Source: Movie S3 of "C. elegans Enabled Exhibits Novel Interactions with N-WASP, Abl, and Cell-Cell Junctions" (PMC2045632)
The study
The authors film living C. elegans embryos during ventral enclosure, the stage when the epidermis spreads over the ventral side, and test what UNC-34/Enabled, the N-WASP homolog WSP-1 and cell-junction proteins do in epidermal cells.

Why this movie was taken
It is the wild-type reference for cell-edge behaviour, to be compared with embryos lacking UNC-34 and WSP-1. The embryo expresses dlg-1Δ7::gfp, described as a dlg-1 transcriptional reporter, used here to visualize epidermal cells and their protrusions. Single greyscale panel: brighter means more GFP. Each frame is a projection from a spinning-disc confocal 4D recording, ventral view, anterior to the upper left. Frames are 50 s apart; 78 frames, about 64 min if all are consecutive. No clock or scale bar is given. The paper distinguishes two pairs of ventral leading cells and, posterior to them, pocket cells.

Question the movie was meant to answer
What do the free edges of ventral epidermal cells look like in a wild-type embryo, how do they change over time, and do they differ between cell groups?

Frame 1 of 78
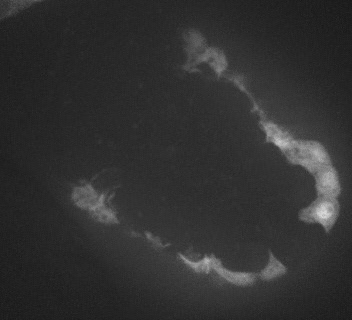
The ventral epidermis is still wide open in this embryo, with its left and right margins facing each other across a broad gap. The gap is not empty: ventral neuroblasts normally lie there, unseen because they lack the reporter. The GFP seems to fill the epidermal cells, so it outlines cell bodies and protrusions but does not show actin or junctions directly.

In earlier work, two pairs of anterior leading cells crawl over the neuroblasts on actin-rich protrusions and meet at the midline. The pocket cells behind them then close, probably partly by a supracellular actomyosin purse string. Branched actin driven by Arp2/3 is needed for this migration; UNC-34/Enabled is expected to promote filament elongation and WSP-1 to activate Arp2/3. This wild-type embryo sets the baseline for mutants lacking UNC-34 and WSP-1.

The edges already differ by region. The two anterior clusters, probably the leading cells, have ragged margins, and one extends fine, filopodia-like processes over the neuroblasts. The posterior cells, probably pocket cells, have mostly smooth, concave edges with a few broad or pointed projections. The thin, faint stretches between them may be cells seen edge-on, or cells with little reporter. One frame cannot show which protrusions are advancing.

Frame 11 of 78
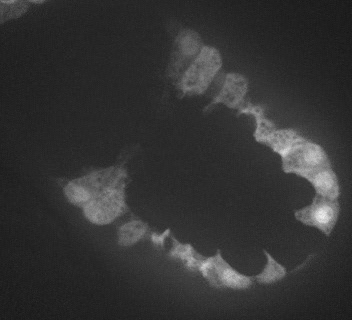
The anterior epidermal cells are spreading toward the midline faster than the posterior cells, so enclosure is led from the front. Over about 8 min the probable leading cells broaden into wide sheets, and the opening near them narrows by almost a third, while the rear arcs draw in by only about an eighth. One cluster keeps making and remodelling fine processes at its inner margin. Branched actin probably pushes these edges forward, although cytoplasmic GFP cannot show this, and some of the apparent growth may be cells coming round the embryo's curved flank into view.

The faint stretches behind the leading cells have become distinct cell bodies on both sides, which favours edge-on cells over low reporter expression. On one side, thin arms curve around a round, unlabelled space, perhaps a neuroblast, and form a crescent before the epidermis becomes a more continuous strip there.

The most posterior cells keep their concave edges and pointed projections. A slender labelled strand appears along the rim between the two sides within two minutes. It shows first at its far end, apart from the pocket cell, and only later links to that cell's corner, so it looks more like a thin cell edge coming into view than a process growing out. The two sides have not met.

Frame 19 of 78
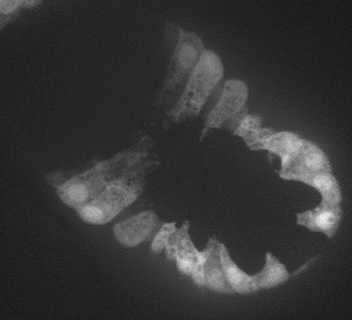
The leading cells are now racing to the midline by elongating: over about 7 min both anterior clusters have stretched into long sheets whose frayed tips nearly face each other, although contact is not clear. Their bright, probably nuclear regions stay near the lateral ends, so the fronts are advancing faster than the cell bodies. Small GFP-free spots, probably vesicles or yolk granules, show up in the spreading cytoplasm. The cell behind each cluster also lengthens, and one carries a thin process at its tip.

Protrusion has spread backward on both flanks. On the side with the crescent, a faint film of cytoplasm spreads across the round, unlabelled space and then thickens, as expected if the epidermis is covering a rounded neuroblast, though engulfment would look similar. On the opposite side the cells widen, a smaller unlabelled hole fills in, and a wedge-shaped cell pushes out a blunt, ruffled front.

The most posterior pocket cells keep their smooth arcs between pointed tips. Such arcs would fit tension between anchored points, but GFP cannot show actomyosin. The slender rim process has barely lengthened, so it may be a thin cell seen edge-on rather than a growing protrusion.

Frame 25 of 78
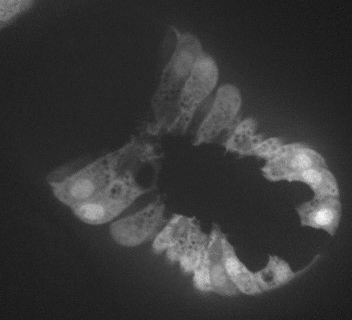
The leading cells have now bridged the anterior midline. Their frayed tips seem to touch within the last two or three minutes, at a small cluster of bright protrusions where the two sides meet. Overlapping cells would look the same in this projection, so contact is likely but junction formation is not shown. In other work, thin actin protrusions lead the migrating cells and carry preloaded junction components, so junctions can form quickly at the midline [PMC13072950].

One leading cluster has opened a growing round GFP-free area just behind its front, bounded by a thin rim. It may be a large vacuole, a spot where a neuroblast bulges up against a very thin sheet, or a gap between the two cells.

The cells behind the leaders follow. On both sides they lengthen inward, and the wedge-shaped cell first extends a spike, then advances with a broad, jagged front. The rear pocket arcs draw in more slowly and stay deep. One rear cell loses its sharp point for a blunter, uneven edge, puts up a brief ruffle from its arc, and within a minute holds a round GFP-free body beside its nucleus. This sequence suggests uptake by a closing ruffle, so these cells are not wholly inactive. The rim process persists without clear growth.

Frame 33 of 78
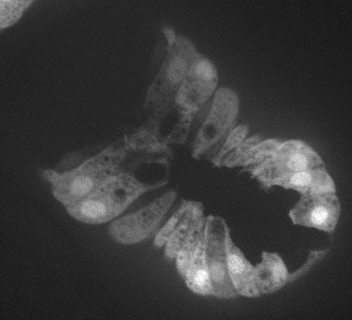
The leading cells are consolidating their anterior bridge while closure moves backward. Over about 7 min their meeting tips become a broader, overlapping mesh instead of pulling apart, which supports attachment, although junctions remain unseen. The GFP-free area near one front enlarges without breaking its rim. A similar area opens near the opposite front, and a smaller one appears inside the cell behind it. This last one looks enclosed by a single cell, so vacuoles or neuroblasts indenting thin cytoplasm seem likelier than gaps between cells.

Behind the leaders, cells on both flanks converge and roughly halve the opening there. One dim, columnar cell trades its spikes for a broad, blunt front with little net advance; the facing edge stays toothed and keeps remodelling its short spikes.

The rear arcs move inward only slightly. The rim process now thickens and fans out toward its counterpart, so it is no longer static: it may be a spreading protrusion or a thin cell turning into view.

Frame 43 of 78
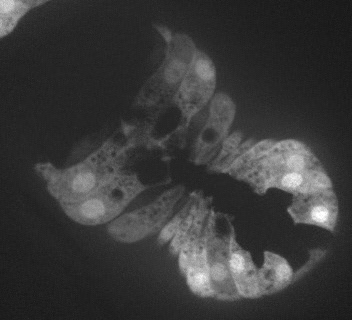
Enclosure keeps zipping backward from the anterior bridge: over about 8 min, the cells just behind the leading cells lengthen inward and narrow the opening there again, while the rear pocket cells barely advance. The bridge holds, but it now thins into strands around enlarging GFP-free areas, and one rim grows faint, so I would no longer call that rim clearly intact.

The dim columnar cell opens a similar round area just behind its front, within its own outline. Nuclei are GFP-bright here, so this is not a nucleus; a neuroblast indenting a thinning cell or a vacuole remains likelier than an intercellular gap.

Edge behaviour shifts locally. The toothed edge loses most of its fine spikes and becomes smoother, while the facing cells gain short, changing spikes as the gap narrows. Farther back, one blunted pocket cell regains a point beside a deep notch, perhaps under tension. The rim process shows no net extension, which weakens the idea that it is spreading.

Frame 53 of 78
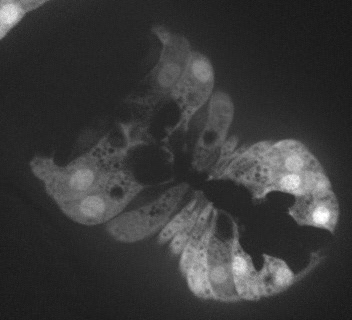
Closure has moved back to the front of the pocket, where the two flanks now nearly pinch together. Over about 8 min the cells there lengthen and taper toward a common point, roughly halving the gap; a dark channel remains, so contact is not shown. As they converge, the ragged spikes on one flank give way to narrow, closely packed tips. This gathering suggests a shift from crawling toward cinching, perhaps by an actomyosin cable or by pull from the neuroblasts below: in other work myosin gathers both at pocket-cell margins and in those neuroblasts [PMC13072950]. Elongation alone could also narrow the tips, and GFP cannot show contractility.

Protrusion has not stopped: the dim columnar cell puts out faint, short-lived tufts from the thin rim around its GFP-free area, and a lobe on the facing edge keeps ruffling. The rearmost pocket cells still hold their arcs and points, and the rim process narrows at its tip, further against spreading.

In the anterior bridge, the GFP-free areas stay large, bordered by changing, beaded strands. A fine spike pokes from one strand into the largest area and is gone again within about three minutes, so the leading cells still protrude there after meeting.

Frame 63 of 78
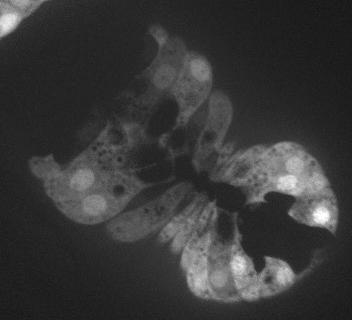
The flanks keep closing behind the first pinch, where a second near-contact is now forming. Over about 8 min the lobe on one edge reaches inward with a thin, ruffled margin, while the dim columnar cell keeps making faint tufts at the corner of its rim. Their separation falls by roughly 40%, nearly dividing the opening into a small front gap and a large rear pocket. The first pinch makes no further net progress and its dark channel remains open, so the advance has shifted to this second site.

This step looks protrusive, with actin-driven ruffles probably searching for the opposite edge. The rear pocket keeps its deep arcs and points instead of rounding up and shrinking, so cinching by a continuous cable gains no support here; local tension remains possible.

In the anterior bridge, strands rearrange around a rounder GFP-free area. A fine spike grows again from a strand into the larger area, lengthens over about three minutes, and later seems rooted on the opposite side. This looks like a protrusion crossing the area, above, below or within it, rather than evidence of a continuous thin sheet, because the rest of the area stays as dark as the open gap.

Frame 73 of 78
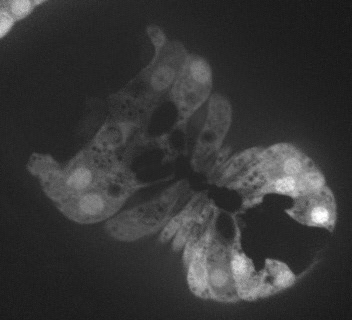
The flanks now appear to meet behind the first pinch, nearly cutting the opening into a small front gap and a large rear pocket. The inner lobe on one flank and the rim corner of the dim columnar cell first seem to touch about three minutes into this interval, and the faint link between them brightens over the next five minutes instead of breaking. Both edges make short-lived, thin tufts before they meet, which supports actin-driven searching; whether a junction has formed is unknown. At the first pinch the channel narrows to a thin neck that is still as dark as the open gap, so the flanks are close there but not shown to be sealed.

The rear pocket barely changes: its cells keep their deep arcs and points. The rim process becomes thinner and straighter, further evidence against active spreading.

In the anterior bridge, the leading cells' outer margin becomes straighter and more continuous as speckled cytoplasm fills the space between the clusters, and a small round GFP-free spot near that margin fades away. The fine spike in the larger GFP-free area disappears within two minutes, as expected of an exploratory protrusion rather than a lasting bridge.

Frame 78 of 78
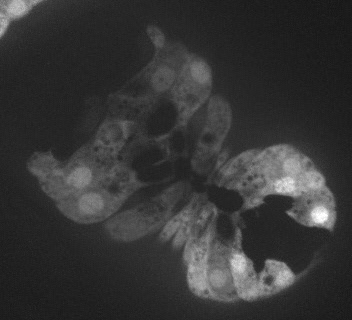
The flanks hold their near-contact behind the first pinch over these last 4 min. The lobe and the dim columnar cell stay together and keep making faint, changing tufts there, which suggests early adhesion, although no junction is shown. The neck at the first pinch stays narrow and dark without clear further closure, and the small gap between the two contacts barely shrinks.

The columnar cell's GFP-free area keeps its size and darkness, so whatever excludes cytoplasm there, a neuroblast under a thinned cell or a vacuole, has not been covered or lost. In the anterior bridge, a fine spike grows again from the rim into the larger GFP-free area, so protrusion continues after the leading cells meet.

The rear pocket is still open, with its arcs and points intact, so this movie does not show how it closes. In this wild-type embryo, leading cells advance as broad, frayed sheets, cells behind them make local, short-lived tufts, and rear pocket cells stay mostly smooth, a baseline for the mutants.

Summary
Ventral enclosure covers the neuroblasts with epidermis. Known models combine branched-actin crawling by leading cells with actomyosin cinching of pocket cells, perhaps helped by myosin in the neuroblasts [PMC13072950]. Here, probable leading cells on both flanks broadened and elongated into frayed sheets by about 15 min (frame 19), their nuclei trailing near the lateral ends. Their tips apparently met at about 18 min (frame 23), and the bridge held afterwards, which suggests adhesion. Closure then moved backward. Cells behind the leaders lengthened and tapered, narrowing the opening by 35 min and nearly pinching it together by 43 min (frames 43 and 53). A lobe and a dim columnar cell then approached one another, making short-lived tufts. They apparently met at about 55 min (frames 66–67) and stayed linked. At 64 min a small front gap and a large rear pocket remained. The rear arcs drew in by about 40% over the first 35 min and then almost stopped, so final sealing is not shown. Cytoplasmic GFP reveals cell shape and protrusions, but not actin, myosin or junctions, so the driving forces remain inferred.

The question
The movie answers partly. Free edges differ by region and change with time. Probable leading cells have ragged margins with fine processes (frame 1), then broad, frayed fronts (frame 19), and form a bridge with changing strands after meeting (frames 25–43). Cells just behind start with toothed or spiky edges that become narrow, packed tips as they converge (frames 43–63). Farther back, a lobe and the dim columnar cell make brief tufts (frames 47–78). The rearmost pocket cells keep mostly smooth arcs between points throughout (frames 1–78), with one brief ruffle (frames 23–24). Cell identities are inferred from position, 50 s sampling misses fast dynamics, and this is one embryo, so its variability is unknown.

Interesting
1. Large GFP-free areas open behind several advancing fronts (from frame 23) and persist to the end, some as dark as the open gap. A smaller one forms in a rear pocket cell just after a ruffle (frames 23–25), and a similar one forms in a leading cell of the embryo lacking UNC-34 and WSP-1 (Movie S4), where the leading cells have not met. They could be neuroblasts indenting thinned cytoplasm, vacuoles, material taken up by the cell or, in the bridge, gaps between cells. I am sure they exist, but not what they are. Membrane and neuroblast markers, viewed in optical cross-section, would distinguish these.

2. Fine spikes repeatedly reach into a bridge GFP-free area after the leading cells meet (frames 50–52, 55–64 and 75–78), lasting about 2 to 8 min each. Protrusions may still be closing a gap or exploring beneath a sheet. Late protrusion is fairly certain; its role is a guess. Faster imaging of F-actin with HMR-1/cadherin would test it.

3. The rear pocket keeps deep arcs and points and nearly stops narrowing after about 35 min, while the opening closes from the front. Tension may be local between anchored points, rather than a continuous ring. The shape is clear, the mechanics uncertain. Myosin imaging and laser cuts of arcs versus points would test this, in recordings continued until closure.

